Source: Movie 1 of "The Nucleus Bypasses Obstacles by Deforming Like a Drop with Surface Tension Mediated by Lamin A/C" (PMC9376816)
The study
The authors culture migrating cells on arrays of slender vertical microposts, designed to have a bending stiffness similar to collagen fibres, and also in 3D collagen gels. They ask how the cell nucleus deals with thin, discrete obstacles and what part the nuclear lamina protein lamin A/C plays.

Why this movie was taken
It is part of the basic description of cells on the posts, with no drug treatment or lamin mutation. An NIH 3T3 mouse fibroblast stably expresses GFP-BAF (green), which marks the nuclear envelope; a local build-up of GFP-BAF would indicate envelope rupture. The posts (red) are flexible PDMS, about 5 µm tall and 1 µm wide, coated with rhodamine-fibronectin and arranged in circular patterns with gaps of about 6.6 µm between neighbours. Single-panel time-lapse confocal imaging; the printed clock runs from 0 to 420 min over 43 frames, so about 10 min apart. The legend gives the scale bar as 5 µm, but the post spacing suggests it may be nearer 10 µm.

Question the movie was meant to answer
What happens to the shape, envelope and movement of the nucleus when a migrating cell meets slender posts?

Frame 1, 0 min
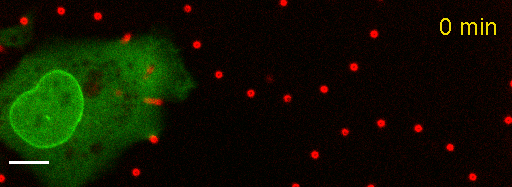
A fibroblast crawls by pushing out an actin-driven front, gripping fibronectin through integrins and contracting with actomyosin. The nucleus, its largest and stiffest organelle, is carried along by cytoskeletal forces passed through LINC complexes, and lamin A/C helps it resist deformation. Here the posts are both anchors and obstacles: the cell can pull on them, but the nucleus must push them aside, deform around them or be held back. BAF binds DNA and inner-membrane proteins, so it outlines the envelope, while its cytosolic pool can rapidly collect on chromatin exposed by a rupture.

At the start the cell is polarised, with its nucleus set well behind a broad protrusion that tapers toward open posts. It is already loading its surroundings: posts within or at the edge of the protrusion appear as slanted streaks, whereas untouched posts are compact rings, so the cell is probably bending them by contraction. The GFP-BAF rim is continuous, with no bright patch suggesting rupture. The nucleus is already notched on one side, but no post is visible in the notch, so its cause is uncertain. A small BAF spot inside the nucleus may be an envelope fold; one optical section cannot settle that. The nucleus has yet to meet the posts ahead.

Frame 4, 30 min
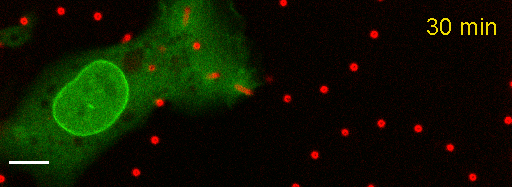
The fibroblast is now migrating by hauling on successive posts, and its nucleus keeps pace without yet touching one. The protrusion spreads onto new posts, and these lean in sequence: one at the 10 min edge has largely straightened by 30 min, while a post at the newest front is strongly tilted. The tilted tips point back toward the cell body, and earlier streaks have returned to compact rings, which supports reversible elastic bending by actomyosin traction. The cell also releases a post on its flank as that side withdraws and the body narrows.

The nucleus advances slightly more than one post gap in 30 min, fairly steadily, and turns its long axis toward the front. Its notch becomes shallower with no post nearby, so internal forces or a pre-existing fold probably caused it. The BAF spot travels with the nucleus, which favours a persistent envelope fold or internal BAF-rich structure. The rim remains continuous, with no sign of rupture. Posts ahead of the nucleus will be its first real test.

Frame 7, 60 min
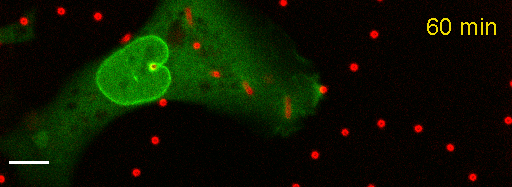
The nucleus has met its first post, and the envelope yields more visibly than the post does. By 40 min the nucleus's leading side is almost touching the post, which dents it by 50 min; at 60 min two lobes have advanced past the post, leaving it at the end of a deep, narrow invagination open toward the front. The post shifts little, suggesting that forces carrying the nucleus forward exceed the local bending resistance of the lamina and chromatin. The internal BAF spot shows nuclear advance continuing at nearly the same rate, so this obstacle is no serious brake.

GFP-BAF is brightest where the envelope cups the post. Its tight confinement favours sharply curved, closely packed envelope seen edge-on, though a small rupture there cannot be excluded.

Meanwhile, the protrusion reaches another post and tilts the one behind it, so traction at the front probably helps pull the nucleus onward, while the rear narrows.

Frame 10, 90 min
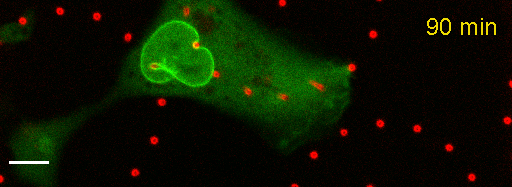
The nucleus keeps moving by folding around its obstacles, at the same pace as before: a little over one post gap in 30 min. The first post shifts only slightly as the nucleus slides past it, so the invagination deepens from front to rear. Ahead of the post, its walls close into a bright seam by 70 min. That brightness lengthens with the seam, as expected for two closely apposed envelope layers rather than a local rupture.

From 80 min the lobes become unequal. The larger advances, while the smaller shortens and trails beside the first post, probably as chromatin shifts into the wider lobe. By 90 min the larger lobe is notched by a second post and its tip touches a third, so the nucleus deforms at two posts at once. The first post now looks slightly tilted, suggesting it bears some load.

The front tilts newly engaged posts and reaches another, while the rear thins to a tether and a flank post straightens on release. Front traction and rear contraction probably both drive the nucleus.

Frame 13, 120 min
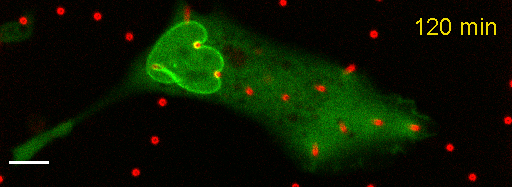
The nucleus has slowed sharply while the front runs ahead, so the fibroblast stretches. The front gains about two post gaps, but the nucleus creeps forward only about 0.3 of one, compared with more than a full gap in each earlier interval. The slowing begins in the first 10 min, just after the leading tip touched the third post. The nucleus is now caught on three posts at once: the first still sits in its fold, the second lies in a deepening notch as the lobe beside it bulges past, and the third begins to dent the leading tip. These posts hardly move, so their combined resistance probably holds the nucleus back. The anchored rear and a flank post, increasingly tilted as that side withdraws, could contribute.

By 100 min the front has seized and bent three new posts; the most tilted then partly recovers and changes direction, as load shifts among adhesions. The rear pad, which ran out of view at 90 min, draws in to a thin tail whose tip then stays almost in place to 120 min, so the rear still has a hold.

GFP-BAF is bright where the envelope wraps the second and third posts but forms no spreading patch, favouring tight curvature over rupture.

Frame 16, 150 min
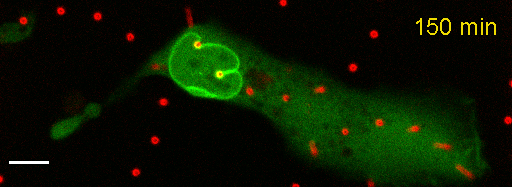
The nucleus breaks free of the first post and speeds up, recovering roundness at its rear while folding more deeply around the posts ahead. Until 140 min it only creeps forward as the smaller lobe shrinks beside the first post. By 150 min that post stands behind a smooth, convex rear envelope, and the nucleus has advanced about half a post gap, mostly in the last 10 min. The tail tip is already slipping forward by 130-140 min, and makes its largest retraction, about 0.8 post gap, in that same last step. The nucleus was probably held by both the post and rear tension: the tail started to give way first, but its big retraction and the post's release fall between the same two frames, so their order is unresolved.

A bright crease on the flank is probably the remnant of the old fold. The third post is now enclosed at the end of a sealed seam, like the first before it, while the lobe outside the second post shrinks. BAF stays confined to folds and post contacts, with no clear rupture.

The front bends two more posts as older ones straighten, passing traction forward.

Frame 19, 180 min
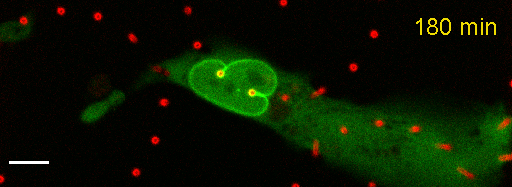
The nucleus sheds the second post and resumes passage at about one post gap in 30 min, unfolding at one obstacle while folding around another. Its fastest step is the first 10 min: the smaller lobe outside the second post is drawn in, the post emerges beside a smoothed envelope, and the internal BAF spot jumps forward before slowing as the next post indents the leading side. The fold around the third post swings from opening forward to opening on the flank and then shortens, suggesting that this post will also leave sideways. The newly met post becomes enclosed in a front-opening seam by 180 min.

The bright flank crease disappears as the nucleus is released, favouring an envelope fold that smoothed out over a rupture scar, though it could have left focus. BAF remains confined to post-associated folds.

The withdrawing flank lets a strongly bent post spring upright, and by 180 min the front has bent two more, maintaining forward traction. The rear remnant is still drawn along behind.

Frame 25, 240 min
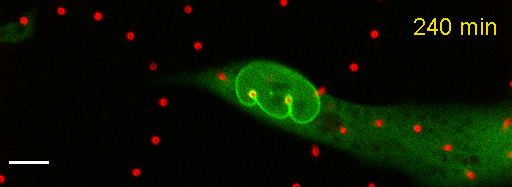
The nucleus keeps threading the array but at about half its earlier pace, roughly one post gap in 60 min, and unevenly. Over half of that comes by 200 min, as the lobe behind the third post is drawn in and leaves that post at the rear edge. From then to 240 min the nucleus creeps at about 0.15 gap per 10 min, held in folds at the fourth and fifth posts. The third post separates by 220 min behind a smooth envelope, supporting the expected sideways exit. The fourth post's seam first lengthens, then swings from front to flank and opens as its rear lobe shrinks, while the fifth post makes a new fold. Nuclear contents are probably redistributing around each post into the advancing lobe. BAF stays bright only along folds and posts, with no sign of rupture.

The rear remnant merges with the narrowing tail, suggesting it was never fully severed. The withdrawing rear sharply bends a flank post at 220 min, then releases it upright. Several posts beneath the protrusion also straighten, so weaker local traction, along with post resistance, may explain the slower pace; the leading edge is now out of view.

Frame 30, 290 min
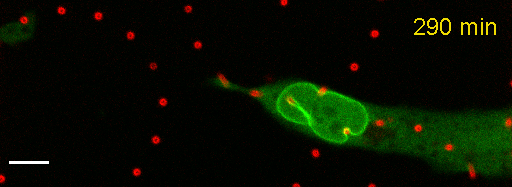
The nucleus surges and then slows: it covers about 0.8 post gap by 260 min, over half of it in the first 10 min, then only half a gap over the next 30 min. The surge comes as the small lobe behind the fourth post is drawn in. That post sits at the rear edge by 250 min, and the envelope has rounded up smoothly in front of it by 260 min. The slowdown begins as the leading side meets a seventh post, while the fifth is still enclosed and a sixth notches the opposite flank. Their combined resistance probably restrains the nucleus, as in the earlier stall, although the surge itself began with three posts engaged.

The fifth post's fold lengthens into a long seam as the nucleus slides past, and by 290 min the seventh post splits the leading edge into two lobes. GFP-BAF stays along these folds, with no sign of rupture. The internal spot is no longer distinct, perhaps hidden by the fifth post's fold.

The tail narrows to a thread, and the third post beside it tilts increasingly to 280 min. This anchored, contracting rear may add drag. A flank post farther forward also bends sharply as that margin withdraws.

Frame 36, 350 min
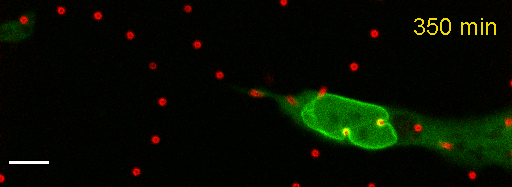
The nucleus creeps under combined restraint, then frees itself from the fifth post and lurches forward, repeating the earlier cycle of snagging and release. It advances about 0.7 post gap in the hour, slowly from 300 to 340 min and fastest in the last 10 min. The small lobe behind the fifth post's seam shrinks until the post emerges behind the nucleus at 350 min. The fifth post leans forward most at 320-330 min, by about a sixth of a gap, so it probably bears part of the load. A faint crease left at the rear is probably the collapsing fold.

The leading side meets an eighth post by 310 min and indents around it; by 350 min the post sits in a pocket. As the lobe ahead of the seventh post grows, that post's notch becomes a flank notch. BAF concentrates at these contacts without a spreading patch, and the nuclear interior keeps a steady GFP-BAF level, so neither suggests rupture.

The tail releases the third post by 310 min, well before the lurch, so fifth-post release is the closer candidate trigger. The protrusion narrows, freeing a flank post and bending another.

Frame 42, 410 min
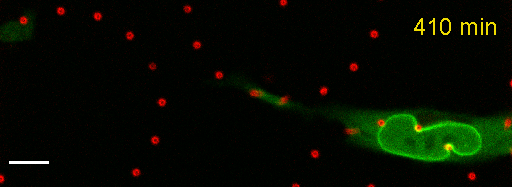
The nucleus goes through another cycle of snagging and release, its strongest so far, creeping only about half a post gap from 360 to 390 min, then surging about one and a half gaps in 20 min. During the creep, the seventh post holds a flank notch and the eighth sits in a bright, closed fold. By 400 min the lobe behind the seventh has been drawn in, and by 410 min both posts lie at or behind a smooth rear envelope. The nucleus immediately folds around a ninth and a tenth post on opposite flanks, becoming S-shaped, so passing many posts has not stopped it refolding. Three or four posts touch it throughout the surge, so the number of contacts alone does not set its speed.

The rear gives way with the surge: the sixth post straightens, and the fifth swings from leaning forward to leaning back as tail material gathers between it and the fourth. Lost rear tension probably helped, though timing cannot separate it from post release.

The nucleus also begins to overtake a round, GFP-poor body, probably a large vacuole or similar organelle, that has ridden just ahead of it since the start. The body is squeezed between the nucleus and the cell margin beside the ninth post.

The rear crease vanishes by 360 min, supporting a collapsed fold. GFP-BAF stays at post contacts, and its level inside the nucleus only continues a slow fade, so neither suggests rupture.

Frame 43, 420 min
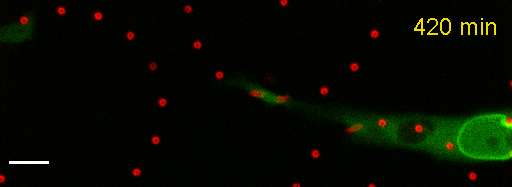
The nucleus slips out of both the ninth and tenth posts in a single 10 min step, its fastest of the movie: the rear envelope advances about two post gaps and becomes smoothly convex. The S-shaped folding was therefore quickly reversible. Lamina tension probably helps: on similar posts, endothelial nuclei depleted of lamin A/C kept their indentations, which was read as a loss of nuclear surface tension (PMC12910434). The two posts stand upright close to their original positions, again showing that the nucleus yielded more than they did. It is already cupping another post on its leading flank with locally bright BAF; its front is out of view.

The nucleus has left behind the GFP-poor body that used to ride ahead of it. The body was pressed against the cell margin as the nucleus passed, and now rounds up around the ninth post, in the cytoplasm the nucleus has just left. The nucleus can thus overtake a large organelle in this narrow cell as well as the posts.

The fourth, fifth and seventh posts stay tilted and the tail stays attached, so complete rear detachment is not needed for this surge. The visible envelope shows no rupture patch, though the hidden front cannot be judged.

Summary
The fibroblast moves by gripping fibronectin-coated posts at its front, bending them by contraction and releasing them as its rear withdraws. These forces probably pull and push the nucleus through the array. At 0 min the nucleus has no post inside its outline. It meets its first at 40–60 min, and by 90 min it has folded around that post and been notched by a second. Three posts together nearly stall it by 120 min while the front runs ahead. It then sheds them one by one (first 150 min, second 160–180 min, third by 220 min), refolding around new posts as it goes. Each time, one lobe advances while the other shrinks and is drawn in, and the envelope smooths behind the departing post. Later progress alternates creep and surge: a surge at 250 min, slow by 290 min, a lurch at 350 min, and the largest surges from 390 to 420 min. At 420 min its rear is smooth and convex, its leading flank already cups another post, and it has left behind a GFP-poor body, probably a vacuole, that had ridden ahead of it.

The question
The nucleus deforms locally and reversibly around slender posts, forming deep folds that can seal into double-envelope seams, yet it keeps moving (90, 180 and 290 min). It smooths after release (420 min). Overall it also becomes longer and narrower as the cell narrows: length is about 1.4 times width at 40 min, 2.3 times at 340 min and 2.7 times at 410 min. Single posts barely slow it, and several at once often coincide with slowing, notably at 120 and 290 min. Contact number alone does not set the pace, because the 250 and 390–410 min surges begin with three or four posts engaged. GFP-BAF brightens only along folds and contacts, without a spreading or lasting patch. Its level inside the nucleus only fades slowly, so I see no evidence of rupture. The nuclear cross-section shrinks gradually, by roughly 15% from 40 to 350 min, without a sudden drop; one plane cannot tell volume loss from a change of shape or height.

The movie answers shape and movement clearly for this cell, and envelope integrity partly. Small or brief ruptures could be missed in one optical plane every 10 min, especially beside bright folds. It cannot test lamin A/C's role.

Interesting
1. Nuclear movement is stick-slip. Surges coincide with release from posts, sometimes with rear retraction (150, 400–410 min), suggesting stored tension. The pattern is clear, the cause uncertain. Laser-cutting the tail during a stall, or disrupting LINC complexes, would separate rear drag from post resistance.

2. Folds resolve by lobe competition. The losing lobe shrinks as the other grows, and folds often swing from front to flank. This could reflect chromatin flowing through the neck between lobes, or rotation of the whole nucleus. I am confident of the shape change, less so of flow. Tracking labelled chromatin loci in 3D would distinguish them.

3. Posts bend strongly under protrusions and withdrawing margins, into streaks more than twice a post's width. They bend much less when indenting the nucleus (180, 290 min); even the fifth post, enclosed for over two hours, leans forward by only about a sixth of a gap (320–330 min). The nucleus may be softer than the posts at this scale, or may press lower on the shaft, where the same force deflects the tip less. I am moderately sure of the contrast. 3D post imaging, with calibrated stiffness and varied lamin levels, would test this.

